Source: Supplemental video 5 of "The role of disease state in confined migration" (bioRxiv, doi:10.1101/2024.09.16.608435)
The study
The author seeds cancer and healthy human cells into collagen I-coated PDMS chips with microchannels 3 or 10 µm wide, with no external pressure applied, and compares their nuclei before, during and after migration.

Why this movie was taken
It belongs to the live-cell experiments on nuclear integrity under confinement. The cells are MDA-MB-231, a highly metastatic human breast cancer line, transfected with nls-eGFP (green), a fluorescent protein carrying a nuclear localisation signal. It is normally held in the nucleus; the nucleus/cytoplasm intensity ratio is used as a readout of nuclear envelope integrity. The caption gives a 3 µm channel; the companion video shows a 10 µm channel. The frames carry no width label, and channel walls are not labelled. Single green-channel panel, taken on a widefield microscope (Axiovert 200M or Axioobserver Z1). Scale bar 20 µm. No clock is printed and the frame interval is not stated; chips were imaged over several days.

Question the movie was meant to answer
How do the position, shape and distribution of the nls-eGFP signal behave over time in a cell in a 3 µm channel?

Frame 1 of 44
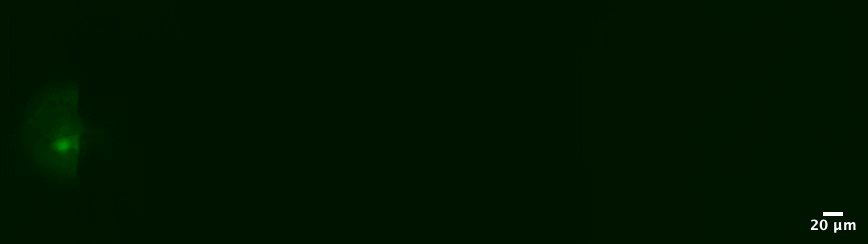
This MDA-MB-231 cell has not yet entered the channel, and its nucleus cannot be identified yet. Beyond a sharp straight boundary, probably the PDMS face with the channel mouths, there is no labelled nucleus. Outside it, nls-eGFP forms a dim disc about 32 µm tall, cut off by the face, with one brighter spot of roughly 4–7 µm. The disc is probably a cell lying out of the focal plane; similar clipped, blurred discs appear in a companion movie of these cells. The spot is smaller than the nuclei in the companion 10 µm movie (about 10 by 14 µm), so it may be another cell or debris. Neither tests envelope integrity.

Sizes in these notes are rescaled. The printed bar is probably about three times too large: bars of that scale would make the companion's 10 µm channel about 35 µm wide, whereas two other movies of this chip layout give channels about 150 µm long. Printed-bar sizes would be about 3.1 times larger.

With no applied pressure, the cell must pull itself in, using actin-driven protrusion, adhesion to collagen I and actomyosin contraction. The nucleus, stiffened by lamins and chromatin, is the part that must deform. Importins normally concentrate nls-eGFP there. In other confined cells the envelope can rupture and spill such reporters (most HT1080 cells did so in 3 µm channels, PMC12583611), and ESCRT-III helps reseal it (PMC5069351).

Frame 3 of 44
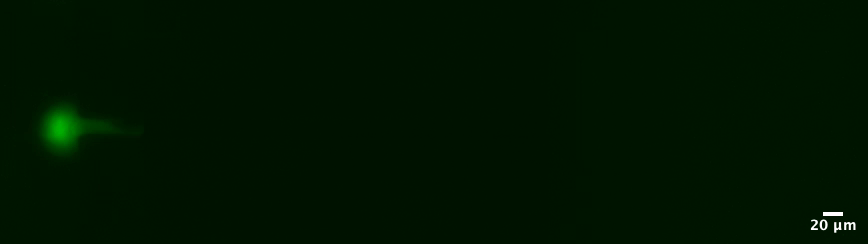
The cell body is still outside, but labelled material now reaches about 20 µm past the channel face, so the cell has probably sent a cytoplasmic protrusion in ahead of its nucleus. It is already in place in the first image that shows this cell in focus. The brightest signal stays in a broad, rounded body about 10 µm across at the mouth, while the extension is much dimmer and tapers along one wall, which fits cytoplasm better than a squeezed nucleus. Actin polymerisation and collagen adhesion would plausibly drive this exploration, leaving the nucleus to follow.

Reporter in the protrusion means that some nls-eGFP lies outside the nucleus. That could be incomplete import of an overexpressed protein, envelope rupture, or mitotic breakdown in a rounded cell; no nuclear edge is resolved to decide. The brightening is not safe evidence either, because refocusing or cell settling could cause it. The rounded body sits about level with the centre of the earlier dim disc, so that disc was probably this cell out of focus.

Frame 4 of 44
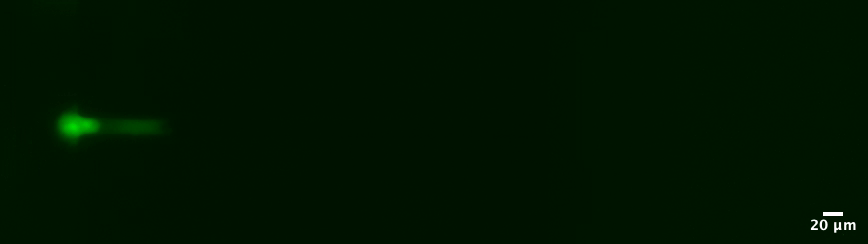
The cell now appears to be feeding its nucleus into the channel behind the protrusion. A bright, blunt-fronted lobe has pushed about 6 µm past the channel face, while the rounded body outside has shrunk and drawn toward the mouth. The lobe's sharp step down to the dim extension is probably the leading nuclear edge, with the rest of the nucleus still at the entrance. This makes mitotic breakdown less likely.

Ahead of it, the protrusion has advanced about 9 µm and now fills the channel more evenly, so it probably offers more collagen-bound anchorage. Actomyosin pulling from the front, pushing from the rear, or both could be driving the nucleus in.

Dim nls-eGFP in the protrusion was present before this entry, so it need not mean squeezing ruptured the envelope. The lobe is about four times brighter than the cytoplasm ahead, which argues against complete mixing. The signal inside is about 4.5 µm wide, close to what blur would make of a 3 µm channel, so the nucleus is plausibly squeezed to the stated width.

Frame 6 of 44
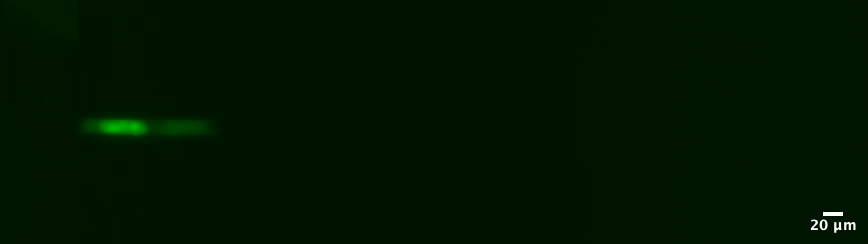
The cell has now pulled its nucleus completely into the channel. The rounded body outside is gone and the cell's rear sits at the channel face. The passage fell between two acquired images (the intervening frame repeats an earlier one), so no waiting time at the mouth can be read from it. The nucleus must still have deformed greatly, from part of a body about 10 µm across to a rod about 4.5 µm wide.

The nuclear front and the cell's leading tip both advanced about 16 µm, so nucleus and protrusion moved together. That fits a front adhered to collagen and coupled to the nucleus by actomyosin, but rear contraction could contribute.

The nucleus is now a blunt-ended rod about 15 µm long, three times longer than wide, bordered by dim cytoplasm ahead and behind, which confirms the earlier reading of its leading edge. The total signal in the front cytoplasm barely changed and the nucleus stays about three times brighter, so entry shows no clear large rupture; a brief leak between images would be missed. The lower peak brightness could simply reflect the body flattening into the channel.

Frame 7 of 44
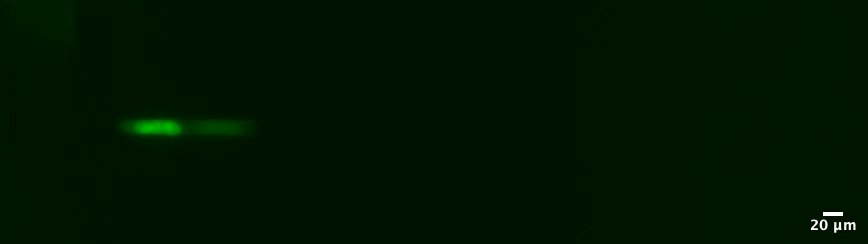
The cell has switched from forcing its nucleus through the entrance to travelling inside the channel. Its tail, nucleus and leading tip all advanced about 11–13 µm, so over this interval it translocated as a unit with almost no stretching, and its rear is now well clear of the channel face. Front extension and rear retraction were therefore closely matched here, probably through actin-driven advance, collagen adhesion and actomyosin contraction at the rear.

The nucleus sits toward the back, with a short tail behind and a much longer cytoplasmic front. It remains a blunt rod about 15 µm long, so this step needed little further visible deformation.

The nls-eGFP stays concentrated there with no obvious new cytoplasmic signal. The cytoplasm just ahead of the nucleus is still dimmer than that farther forward. Because free eGFP diffuses quickly, this difference more likely reflects cell thickness or organelles excluding it than a local leak.

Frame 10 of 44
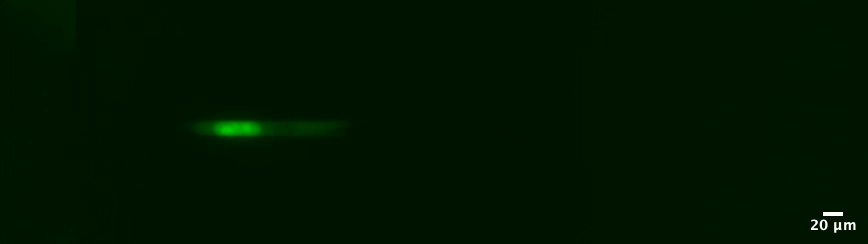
The cell is advancing in two phases: its front reaches forward first, then the nucleus and rear catch up. In the first step the leading tip gained about 12 µm while the nucleus moved about 6 µm and the tail about 4 µm, so the cell lengthened to roughly 53 µm. In the next step everything jumped about 18–20 µm. Probably the front extended by actin assembly while rear adhesions held, then released under actomyosin tension. Front and rear are therefore matched only over longer stretches.

The nucleus stays about 15 µm long through both phases, so neither stretch nor fast travel visibly deformed it further. Its two brighter regions move with it, plausibly separated by nucleolus or dense chromatin that excludes nls-eGFP, though a shallow indentation is possible. The front cytoplasm is dimmer and more evenly spread, probably thinned by extension, since its total signal did not rise. The nucleus is now about five times brighter than it, which gives no sign of rupture.

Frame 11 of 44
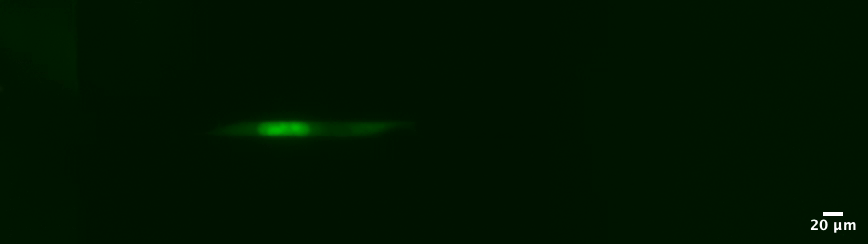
The cell now moves its nucleus forward while its rear lags, so the nucleus does not simply travel with the tail. The tip gained about 20 µm and the nucleus about 15 µm, but the tail only about 8 µm, so the cell lengthened from roughly 53 to 66 µm. This amends the earlier two-phase reading, in which nucleus and rear caught up together.

The cytoplasm behind the nucleus lengthened from about 9 to 16 µm and now tapers toward one wall, as expected if the rear is still held there by collagen adhesions. The tip narrows along the opposite wall, probably as a thin leading protrusion. Forward pulling by actomyosin linked to the nucleus fits this lag better than tail retraction, although contraction just behind the nucleus could still push.

The nucleus has begun to stretch with the cell: it is about 10% longer, near 16 µm, and about 12% dimmer with its total signal unchanged, so the same reporter is simply spread along a longer rod. The front cytoplasm holds a faint brighter patch, but its total signal barely rose, so this probably reflects local thickness rather than rupture.

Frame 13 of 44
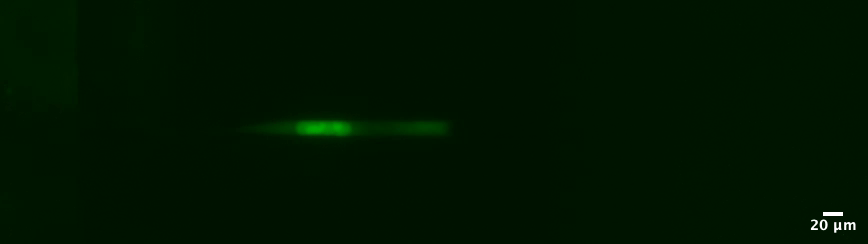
The cell has filled out its thin leading protrusion and carried its stretched body forward, so its front now plugs the channel with a blunt edge instead of tapering along one wall. Tip and nucleus each advanced about 13 µm and the tail about 10 µm. The cell is therefore still roughly 67 µm long, with its rear nearly keeping pace, probably because rear adhesions released under actomyosin tension.

The brighter front cytoplasm has moved with the tip and ends where the cell fills the channel. This supports local thickness over leakage, with cytoplasm probably flowing into the space the protrusion opened.

The nucleus keeps stretching: it is another 8% longer, now about 17.5 µm and nearly a fifth longer than before the cell elongated, and the dim band between its two bright regions is clearer. Tension along the stretched cell is the likely cause. Its ends stay sharp and its total signal is unchanged, so its slight dimming is dilution along a longer rod and no rupture is evident.

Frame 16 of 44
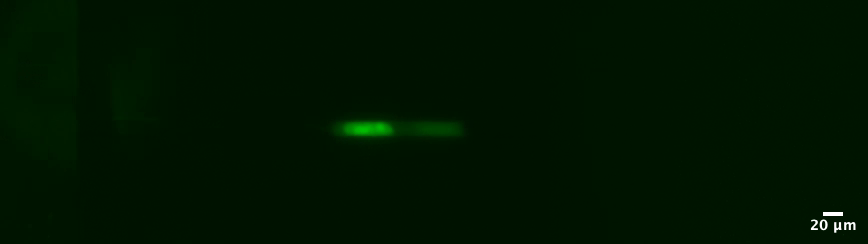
The cell has pulled in its stretched rear while its front has nearly stalled, shortening from roughly 68 to 46 µm. Its tip gained only about 4 µm and its nucleus about 14 µm, but its tail gained about 26 µm, mostly late in the interval. Rear collagen adhesions probably gave way, letting tension and actomyosin contraction recoil the tail.

The tail moved about three times as far as the nucleus during the main retraction, so the recoil mostly consumed trailing cytoplasm. The nucleus also closed in on the slow front, which fits continued pulling from ahead, pushing from behind, or both.

The nucleus shortened by about 13%, its leading end became bevelled, and its nls-eGFP signal brightened by about 11% while its total stayed the same. It therefore recoiled with the cell, packing the same reporter into a shorter rod. The front cytoplasm also brightened as it shortened, but its total signal did not rise, so this is bunching rather than leakage and the retraction caused no evident rupture.

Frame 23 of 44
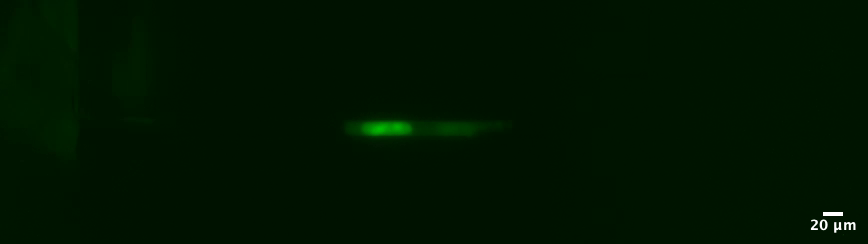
The cell has nearly paused after its recoil and is now starting to reach forward again. Over the whole interval its nucleus and tail each crept only about 6 µm, less than they often covered in a single step before, and about half of that came late. The tip gained about 8 µm gradually, then a thin protrusion shot another 7 µm along one wall in the last step, while the channel-filling front behind it did not advance. The cell has relengthened from roughly 46 to 54 µm. Probably the recoil spent its stored tension, and actin assembly is rebuilding a front whose new collagen adhesions do not yet pull strongly.

The trailing cytoplasm stays short, about 5–8 µm, so nucleus and tail crept together and this pause does not separate pulling from pushing.

The bevelled nuclear end rounded off by the next image, suggesting a brief, reversible deformation or rotation. The nucleus stays about 15 µm long, as short as before the stretch, and nls-eGFP remains concentrated, with no evident rupture.

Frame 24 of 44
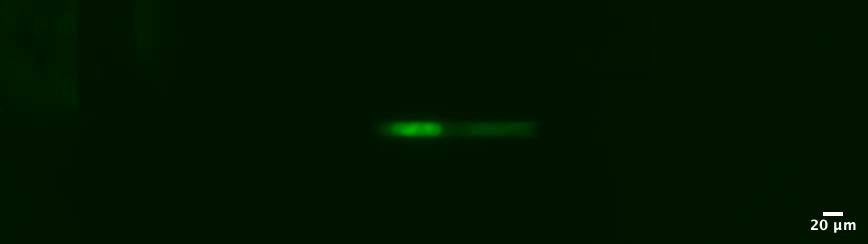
The cell has filled its thin leading protrusion and resumed fast travel, ending the near-pause. The channel-filling front advanced about 19 µm to almost reach the tip, while tip, nucleus and tail each moved about 10 µm. The cell therefore stays about 54 µm long, so its rear is releasing as fast as its front extends.

This repeats the earlier sequence, in which a wall-hugging protrusion thickened as the body came forward. The protrusion probably gained enough collagen adhesion to bear actomyosin tension, while cytoplasm flowed into it. Because nucleus and tail moved equally, this step cannot separate pulling from pushing.

The front cytoplasm is now longer and more even, as expected if it has flowed forward to fill the protrusion. The nucleus remains about 16 µm long with its two brighter regions in place, but it dimmed by about 9%. The front's total signal rose by about an eighth, a change no larger than the scatter in earlier images. Rupture is therefore not evident, although a small, brief leak cannot be excluded in this step.

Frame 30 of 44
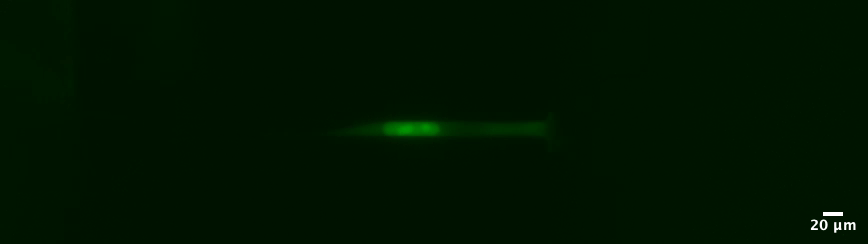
The cell has stopped advancing and become bipolar, stretching toward both ends of the channel with its nucleus held between. Early on, its former tail grew about 15 µm back toward the entrance as a tapered, wall-hugging extension, while the nucleus slipped back about 4 µm. Material moving backward from the old rear is probably a new protrusion, not lagging tail, suggesting weakened front-rear polarity, perhaps through Rac/Rho rebalancing.

The front meanwhile probed the exit. Its tip thinned and reached the opening, and a fine thread turned along the outer face for about 6 µm, then withdrew into the channel. The front next refilled the channel, and a faint fan wider than the channel appeared at its tip, so the cell has found the exit and begun spreading beyond the walls. The nucleus regained about 2 µm forward, so the reversal did not take hold.

The nucleus lengthened gradually from about 16 to 18 µm as the cell stretched from 54 to about 70 µm, plausibly under opposing pulls. It dimmed by about 15% while its total signal fell only about 3%, so stretching explains most of it. The front's total signal did not rise, so rupture is not evident.

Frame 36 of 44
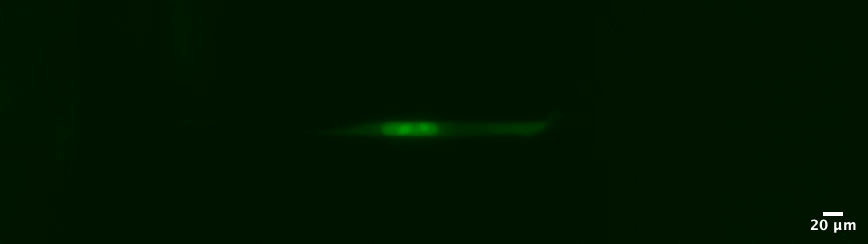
The cell is caught in a tug-of-war between its two ends: it lost its hold at the probable exit, slipped back, then recovered with almost no net progress. The fan first collapsed to two short prongs along the walls, so spreading outside had not become stable. The front later withdrew about 8–9 µm while the nucleus and rear extension shifted about 3–4 µm toward the entrance, and a faint thread reached farther back. By the current frame the front and nucleus had regained that ground, and a thin tip again angles past the wall where the fan had been, supporting an opening there.

Front adhesions probably failed, letting tension from the rear draw the nucleus back until new front adhesion pulled it forward. This favours a front-to-nucleus pull, although a rear protrusion could also contribute.

The nucleus stays about 17–18 µm long with both bright regions intact. The withdrawn front brightened mildly, probably because cytoplasm bunched up, since its total signal did not rise; the nucleus did not dim correspondingly, so rupture is not evident.

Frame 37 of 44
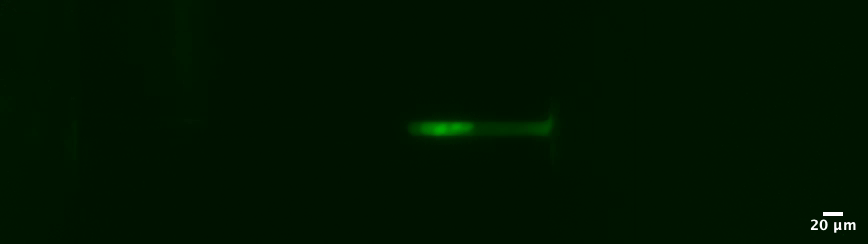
The cell has ended its tug-of-war by giving up its rear hold. The long backward extension collapsed, bringing the rear edge forward about 27 µm in one step, while the nucleus advanced about 11 µm and the front stayed almost in place. The cell shortened from roughly 76 to 50 µm, leaving only a short, blunt tail of about 5 µm. At the front, faint material now flares to both sides of the channel, so the cell has probably spread along the exit face and gained an anchor there. Rear collagen adhesions then probably failed under actomyosin tension, as in the earlier recoil.

The nucleus shortened by about 7%, to about 17 µm, brightened by about 11% with its total signal unchanged, and again became bevelled at its leading end. The same changes followed the previous recoil, which supports release of stretch, with or without rear compression; a small rotation could contribute to the bevel. The front cytoplasm brightened too, mainly near the exit, but its total signal inside the channel did not rise, so this fits bunching and the abrupt release caused no evident rupture.

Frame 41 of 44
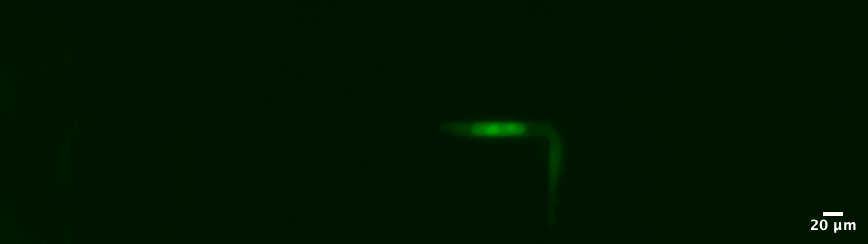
The cell is now establishing itself outside the channel and drawing its nucleus toward the exit. Its front first spread as a faint two-sided fan while the nucleus advanced about 10 µm. The fan then shrank, the rear reached back about 5 µm, and the nucleus slipped back about 1 µm. Finally the cell turned a right angle and sent one arm about 30 µm along the exit face, and the nucleus moved forward another 8 µm, ending about 9 µm short of the opening.

The cell has sent most of its front into this one arm, probably guided by the PDMS edge. Nuclear advance coincided with front spreading and stalled when the fan shrank. In the last step the nucleus outran the tail, which tapered to about 10 µm. Together these favour actomyosin pulling from collagen-anchored front adhesions, though pushing remains possible.

The bevelled nuclear end became blunt again. The nucleus stays about 17 µm long and bright, while the arm remains dim, consistent with cytoplasm moving outside rather than envelope rupture.

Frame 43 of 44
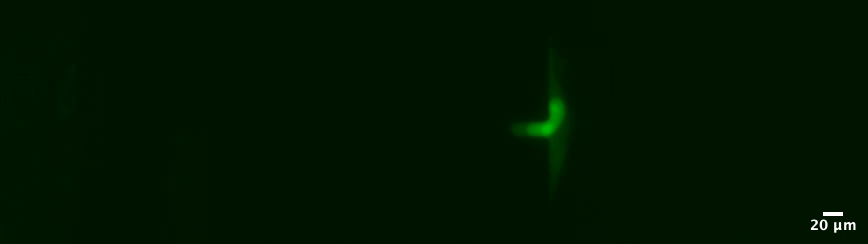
The cell is pulling its nucleus out of the channel, and the nucleus bends almost at a right angle around the exit corner. Its rear advanced about 18 µm since the previous distinct image, leaving roughly half its length outside.

The nucleus turned away from the long arm, into a new arm reaching about 27 µm the other way along the exit face, while the old arm shortened to about 23 µm. The arms are therefore still competing. Actomyosin tension from new collagen adhesions probably drew the nucleus that way. The trailing cytoplasm also shortened, from about 10 to 6–7 µm, so rear contraction may have helped.

The nucleus is still about 17 µm long along its curve, and its exposed half has barely widened, suggesting flexible bending but slow shape recovery. Its brightest region is at the bend, perhaps from local folding or thickness. Its total signal is also about 30% higher than inside the channel, which may simply reflect clearer imaging outside the PDMS. Both arms remain dim, so sharp bending caused no evident rupture.

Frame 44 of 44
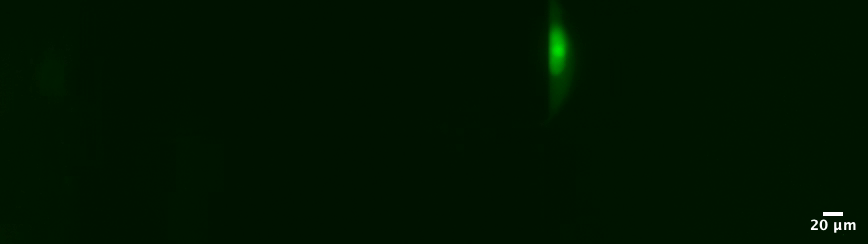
The cell has completed its exit: its nucleus has slid out of the channel and straightened along the exit face, with its centre about 25 µm beyond the bend. The newer arm won the competition. It now runs out of view, while the older arm has gone and the cytoplasm trailing the nucleus tapers back about 14 µm to the channel mouth, where a faint thread may be its last attachment. Probably the losing arm and channel-held rear detached, and actomyosin drew the body toward the surviving collagen adhesions.

The bend was therefore reversible, but the nucleus remains about 15 µm long and is only slightly wider, flat against the PDMS and bulging on its free side. Slow recovery or elongation along the face could explain this. One bright centre replaces two regions. Its total signal is over 40% higher than in the channel, and most of that rise came as it emerged, so a change in focus or optics outside the PDMS is a likelier cause than thickening alone.

The cytoplasm did not brighten similarly, so nls-eGFP stays concentrated in the nucleus. Across the sampled images the nucleus deformed repeatedly without evident rupture, though brief, repaired leaks could have been missed.

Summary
This MDA-MB-231 cell moved its nucleus through a channel about 150 µm long with no applied pressure, by repeatedly extending its front, anchoring and retracting its rear. Times are frame numbers because the interval is unknown, and only 31 of the 44 frames are new images. Sizes are rescaled, because the printed 20 µm bar is probably about three times too large: bars of that scale make the companion's 10 µm channel about 35 µm wide. Dim cytoplasm entered first (frame 3). The nucleus was fully inside by frame 6 as a rod about 15 µm long. The cell then advanced in bursts, stretching to about 68 µm and recoiling to 46 µm by frame 16. It nearly paused until frame 23, became bipolar, first touched the exit at frame 27, and made little net progress until its rear released at frame 37. Competing arms then spread along the exit face. The nucleus bent around the corner at frame 43 and was outside by frame 44.

Actin-driven protrusion, collagen adhesion and actomyosin tension probably powered this cycle, but none was labelled. Nuclear advance often accompanied front anchorage, which favours pulling, although rear pushing remains possible; other work describes both acting in cycles (PMC6627020).

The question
The movie answers this largely. Position: the nls-eGFP peak enters (frames 4–6), advances intermittently, slips back (24–26, 34, 40) and exits (43–44). Shape: a rod about 15–18 µm long and 4.5 µm wide, which fits a blurred 3 µm channel. It lengthened by up to a fifth when the cell stretched and shortened after recoils (16, 37), then bent (43) and straightened but stayed elongated (44). Distribution: the nucleus stayed about 3–5 times brighter than the front cytoplasm (6–41). That ratio varied as the cytoplasm thinned or bunched, but the front's total signal in the channel showed no lasting rise through frame 37, and the nuclear total fell only slowly. The dim cytoplasmic signal was present before nuclear entry. In the companion 10 µm movie the reporter does spread through the cell after exit, with its contrast falling from about 5 to 2 before partly recovering, so a sustained loss would have been visible here. Envelope integrity is supported, not proven: brief repaired ruptures could fall between images, and one cell cannot give a frequency.

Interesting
1. Nuclear advance tracked front anchorage: it stalled or slipped when the front withdrew and resumed when it spread (30–41). The front may pull the nucleus through actomyosin and LINC-complex links. Confidence is moderate. Laser-cutting the actin ahead of or behind the nucleus, or disrupting LINC, would separate pulling from pushing.

2. Nuclear length followed cell length in the channel (correlation 0.86, frames 6–37). Stretching lengthened and dimmed the nucleus; the two rear recoils shortened, brightened and bevelled it, with its total signal unchanged. The nucleus therefore probably bears the cell's axial tension. It was shorter after the first recoil (15 µm) than after the second (17 µm), perhaps because the front stayed anchored or some stretch persisted. Confidence is high for the association, moderate for tension as the cause. Imaging lamin and myosin in 3D, with a rupture sensor such as cGAS, would test it.

3. The nucleus bent sharply yet remained about 15 µm long after exit. It may be flexible but slow to recover its shape, or kept elongated by spreading along the wall. Confidence is high for the bending, low for slow recovery, because the movie ends at exit. Longer imaging with altered lamin A/C or actomyosin inhibition after exit would help distinguish these.

